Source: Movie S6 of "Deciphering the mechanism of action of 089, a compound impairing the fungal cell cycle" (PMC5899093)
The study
The authors investigate how a candidate antifungal compound, called 089, acts on fungi. They use budding yeast to look for its target, then test the compound on pathogenic fungi, including the mould Aspergillus fumigatus.

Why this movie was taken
It is one of four independent replicates (S5-S8) of the control for the 089 treatment movies (S1-S4). A. fumigatus strain A1160 expressing GFP-labelled histone 1 (H1-sGFP), which marks nuclei in green, is shown over a grey transmitted-light-type image of the cells. Conidia (spores) were first grown for 6 h at 37 °C in Sabouraud medium to let them germinate, then given DMSO, the solvent, without 089. Single panel, 10 frames. Timing is uncertain: the supplement and methods say one image every hour over 6 h, whereas the main text says every 10 min, starting after 90 min of treatment. No clock or scale bar is visible in the frames supplied.

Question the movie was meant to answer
What happens to the shape and size of the cells, and to the number and position of their nuclei, over time under the control condition, for comparison with cells given 089?

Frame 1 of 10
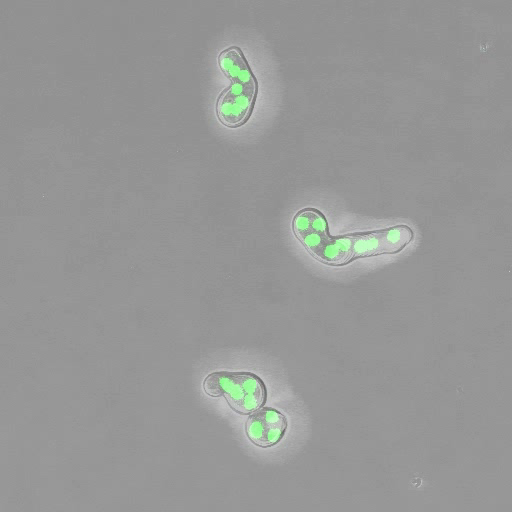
These Aspergillus fumigatus conidia have left dormancy and are at staggered stages of germination, already multinucleate. A conidium normally takes up water and swells while its wall expands evenly all round. It then polarises: actin and the secretory machinery focus wall-building vesicles on one site, pushing out a germ tube that extends at its tip. Nuclei meanwhile divide without cell division, so daughters share one cytoplasm, and microtubules and motors spread them into the tube. H1-sGFP binds chromatin, so each bright body reports a nucleus, although touching ones merge into one blob.

The least advanced cell is still a swollen sphere, with at least three nuclei. The cell touching it holds about four and has put out a short tube whose tip is still free of nuclei. The bent germling farthest from this pair has roughly six or seven. The longest germling has about eight, strung from the spore body to just behind the tip. Counts near four and eight would fit rounds of near-synchronous mitosis, as described in other aspergilli, but overlap makes them approximate.

With solvent alone, the question is whether tubes keep elongating and nuclei keep multiplying and spreading, giving the baseline against which 089 is judged.

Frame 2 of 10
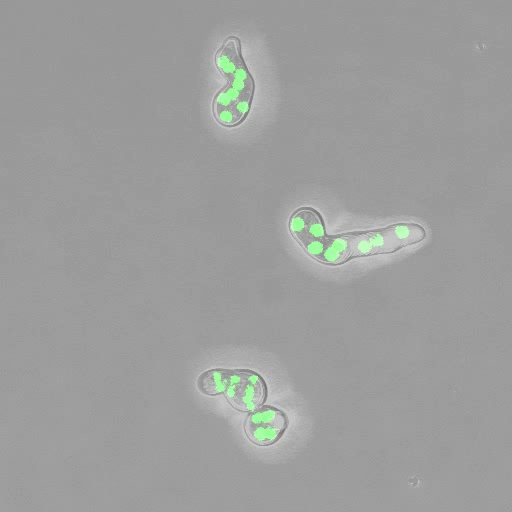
The germling with the short tube appears to be in, or just leaving, a near-synchronous mitosis. Its four plump nuclei have been replaced by about seven or eight smaller, irregular chromatin bodies, several in close pairs, as expected if all four nuclei divided together. Cell-cycle signals sharing one cytoplasm would explain the synchrony. One pair lies at the tube neck, so nuclei are beginning to enter the tube as it lengthens.

The longest germling still has about eight rounded nuclei, probably in interphase, yet its tip has advanced and its leading nucleus has followed. Tip growth therefore continues without nuclear division. The bent germling has pushed out a narrower, nucleus-free tip, suggesting more tightly focused wall delivery; about eight nuclei now resolve in it. The sphere shows four nuclei, one probably hidden before. Its wall has begun to bow outward on one side around a nucleus-free pocket, so it is probably starting to polarise.

Such modest extension fits a 10-minute interval better than an hourly one, but cannot settle it.

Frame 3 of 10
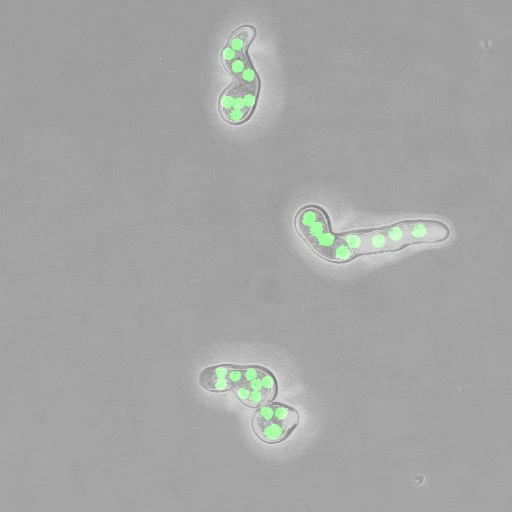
The germling with the short tube has completed its round of division: it now holds about eight separate, rounded nuclei, as expected if all four divided together and then re-entered interphase. This strengthens the earlier reading of near-synchronous mitosis. A pair of nuclei sits inside the tube, behind a nucleus-free tip.

The touching sphere is probably breaking symmetry, because its one-sided bulge has grown plainly. It still has about four nuclei, two of them overlapping, and one lies beside the bulge without entering it, so polarisation appears to begin before its next division.

The two longer germlings keep extending while staying at about eight nuclei each. In the longest, the tip has outrun its leading nucleus, widening the nucleus-free apex, and the nuclei have spread along the tube. In the bent germling, four nuclei now lie toward the growing tip and four remain in the spore body. Microtubules and dynein probably drive this spacing, perhaps aided by cytoplasmic flow.

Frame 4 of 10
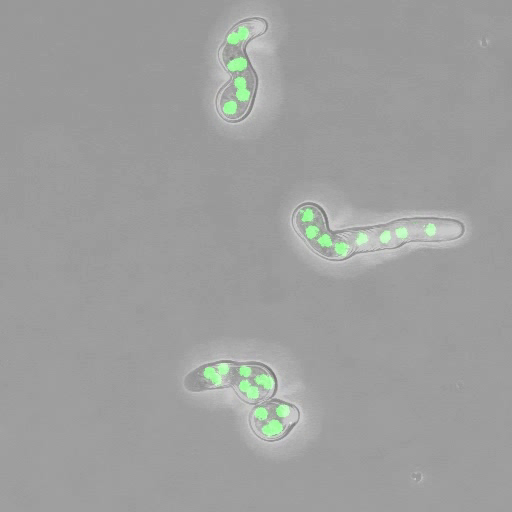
The longest germling may be entering mitosis. Its eight nuclei have become ragged together, and those in the tube are clearly smaller, by about a quarter in projected area, while those in the spore body have hardly shrunk. This is as expected if chromatin is condensing under a shared cell-cycle signal, perhaps slightly earlier toward the tip. The bent germling's nuclei remain plump, so a general imaging change is unlikely, though a focus shift within this one cell is possible. Paired daughters next would confirm it. Its tip meanwhile keeps advancing, with the leading nucleus following.

In the bent germling, nuclei are moving from the spore body toward the neck while the tip lengthens and curves. About seven resolve, and the missing one is probably hidden by overlap rather than lost. The germling with the short tube keeps its eight nuclei through strong elongation, and three now lie inside the tube.

The sphere's bulge has become slightly more pronounced, supporting polarisation with about four nuclei.

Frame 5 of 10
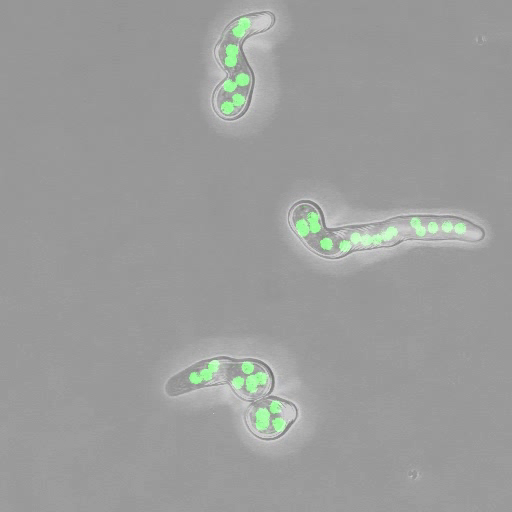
The longest germling has completed a near-synchronous mitosis, confirming that its ragged nuclei last frame were condensing. Its eight nuclei have become about 15 or 16 smaller, mostly rounded ones, with the few uncounted probably overlapping in the spore body. Nuclei from spore body to tip divided within the same interval, so the mitotic signal must act throughout the shared cytoplasm. The tip still advanced strongly, and the leading nucleus closed part of the nucleus-free gap, probably through spindle elongation and then microtubule-based transport.

The neighbours did not follow, so the timing is set within each cell. The bent germling now resolves eight nuclei, showing that the missing one had been hidden; their pairing reflects position, not new division. The germling with the short tube also keeps about eight, three of them in its fast-lengthening tube.

The sphere's bulge has become more pointed while its four nuclei remain in the body, so polarised wall growth is proceeding ahead of nuclear entry.

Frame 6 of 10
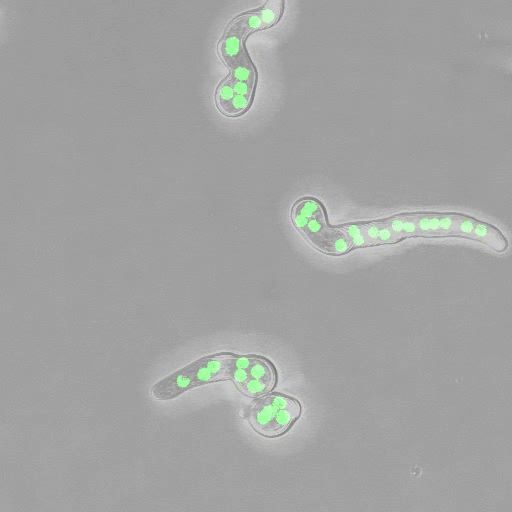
The germlings are spending this interval growing and spacing out existing nuclei, with no new mitosis evident. In the longest germling, the roughly 16 nuclei made in the last division remain rounded, as expected in interphase. They have spread from crowded groups into singles, pairs and a trio that largely fill the earlier gap in the tube. Its leading nucleus has advanced about as far as the tip, so transport is keeping pace with growth. In A. nidulans, dynein is needed to move nuclei out of the spore and space them along the hypha [PMC6065395]; the same machinery probably acts here.

The germling with the short tube still has about eight nuclei, but the foremost has separated from the two behind it and followed the tip. In the bent germling, two nuclei have travelled into the narrow tube, whose tip has now left view. Seven bodies resolve, the largest probably an overlapping pair.

The sphere's four or so nuclei have shifted, but none has clearly entered its bulge. A small, blurred knob has appeared on its opposite side, perhaps a second site of wall growth, though too faint to identify. The cell's lag suggests a slower start, since its neighbour shares the same medium.

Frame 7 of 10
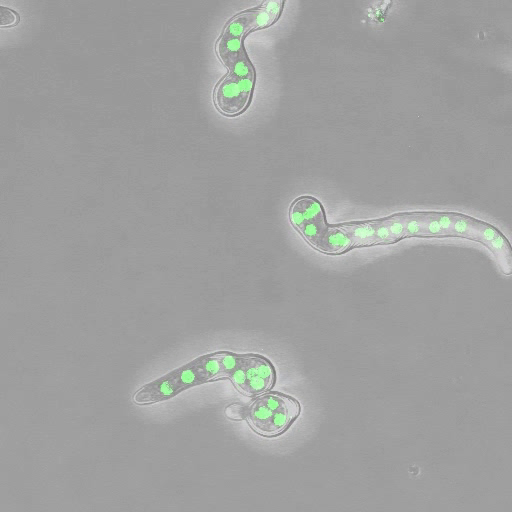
The touching sphere has pushed out a small rounded outgrowth on a narrow neck, almost opposite its earlier bulge, where only a faint smudge was visible before. This is probably a young germ tube, and aspergilli often place a second tube opposite the first, though a wall bleb or a tube rising from beneath the cell could look similar. The bulge has barely grown, so my reading of it as the advancing germ tube is now less secure. Neither projection holds a nucleus. The cell's roughly four nuclei look slightly smaller and more ragged, possibly condensing.

Elsewhere, nuclei are redistributing without dividing. The germling that began with a short tube still has eight, but four are now spaced along the tube and another sits at the neck. The bent germling's enlarged body has resolved into two nuclei, restoring eight, and the rear of its spore body is emptying. The longest keeps about 16, its leading pair following the curving tip.

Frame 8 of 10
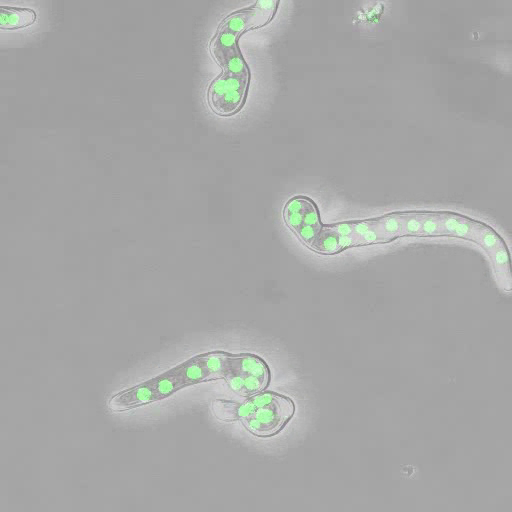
The touching sphere has probably just passed through mitosis. Its four ragged nuclei have given way to about six to eight irregular bodies, some elongated or joined in pairs, as expected if all four divided together, which supports the earlier hint of condensation. Overlap leaves the count uncertain. One group now lies at the neck of the outgrowth, which has lengthened and broadened but holds no nucleus. Continued extension favours a young germ tube over a static bleb, while the older bulge has barely changed.

The longest germling may be starting its first cross-wall: a faint line now crosses the base of its tube, where none was clear before. Sixteen rounded nuclei resolve in it, four behind the line and twelve beyond, confirming one complete doubling from eight.

The neighbouring germling keeps eight nuclei, four spaced along its fast-lengthening tube and four in the spore body; the leading nuclei have followed the tip. The bent germling shows seven, its leading nucleus having probably moved out of view with the tube.

A fifth germling's tube is growing into view, with nuclei now visible behind its tip. Growth and nuclear transport therefore continue with solvent alone.

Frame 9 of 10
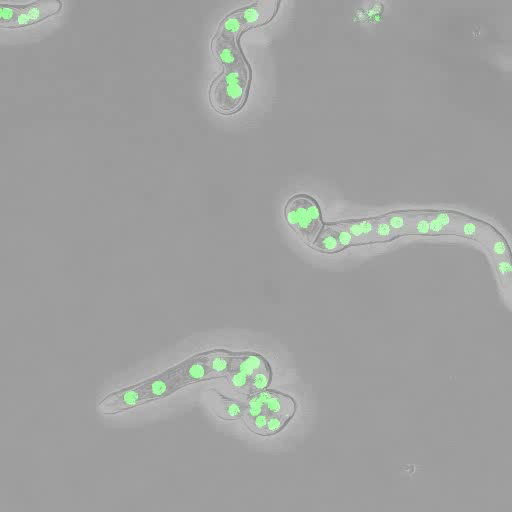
The longest germling is dividing its cytoplasm for the first time: a straight cross-wall now spans the base of the tube, where only a faint line was visible before. It leaves four clustered nuclei in the spore body and about twelve along the tube, so the count stays at 16. In A. nidulans, a septum forms here once a germling is large enough and has completed several mitoses, when an actomyosin ring guides inward wall growth. The same probably happens here; whether a central pore remains open cannot be resolved.

The touching sphere has left mitosis, with about seven separate, rounded nuclei and perhaps one hidden. One has entered the outgrowth, which keeps lengthening, so this is now convincingly a germ tube rather than a bleb.

In the bent germling, nuclei keep moving tipward and the rear of the spore body is nearly empty; overlap and exit from view explain the lower count. The sphere's neighbour keeps eight nuclei as its tip and leading nucleus advance together.

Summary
Germinating *A. fumigatus* conidia focus wall-building at one site and extend a tube, while nuclei divide within shared cytoplasm and spread into it, probably on microtubules with dynein, as in *A. nidulans* [PMC6065395]. At 10-minute intervals the ten frames span about 90 minutes; at hourly intervals, 9 hours. The supplement's hourly timing over 6 h does not fit ten frames. Modest growth per frame and only one nuclear doubling per germling favour 10 minutes. All four starting germlings, multinucleate from the outset, kept growing or began polarising. The short-tubed germling went from four to eight nuclei by frame 3 (about 20 minutes); in frame 10 a nucleus-free outgrowth, probably a second germ tube, appeared behind its spore body. The longest condensed its eight nuclei in frame 4 and held about 16 from frame 5 (40 minutes), with a septum at its tube base faint in frame 8 and clear in frame 9. The sphere began bulging by frame 2, showed a knob on the other side in frame 6 that grew into a tube, took its roughly four nuclei to about eight in frames 8-9, and moved one into the tube. The bent germling stayed near eight until frame 9; in frame 10 the part still in view held about eleven smaller nuclei, up from five or six, so it had probably just divided too.

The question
Under DMSO, cells changed from swollen or short-tubed forms into elongated, polarised germlings. Spore bodies changed little in size, apart from modest swelling of the sphere, so growth was mainly at the tips. The longest germling's tip advanced about 1 to 1.5 nuclear widths per frame up to frame 5. Nuclei doubled in three germlings (frames 1-3, 4-5 and 7-9) and probably in the fourth (9-10). They dispersed along the tubes behind a nucleus-free apex. The movie answers the question clearly in kind but only partly in quantity: few cells, overlapping nuclei, tubes leaving view, no scale bar and disputed timing prevent reliable rates. Two further DMSO replicates also show tubes elongating and nuclei spreading. This movie cannot itself show what 089 changes or whether DMSO has a mild effect compared with untreated cells.

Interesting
1. Nuclei divided together within a germling but at different times between germlings, even touching ones. Cell-cycle signals probably spread through each cytoplasm; *A. nidulans* germlings are likewise described as dividing synchronously or para-synchronously within a cell [PMC4492595]. I am fairly confident; faster imaging with a tubulin or cyclin marker would test it, including whether condensation starts nearer the tip.

2. The longest germling's septum appeared after its nuclei reached about 16, leaving four in the spore body and about twelve in the tube. Size or mitotic number may license septation. However, some *A. fumigatus* germlings on poor medium form septa with a single nucleus [PMC7825634], so nuclear number cannot be a strict requirement there. The septum is clear, the trigger speculative. Calcofluor and an actomyosin marker across many germlings, with cell cycle slowed, would separate the two cues; photoactivated GFP would test whether the compartments stay connected.

3. The sphere's first bulge stalled while a tube grew almost opposite. Competing polarity sites, with one winning, could explain this, although the bulge might be a wall deformation or a slow second tube; two tubes per conidium are common in this species [PMC7825634]. Confidence is moderate for the tube, low for competition. Active Cdc42 or SpaA reporters with z-stacks would test it.

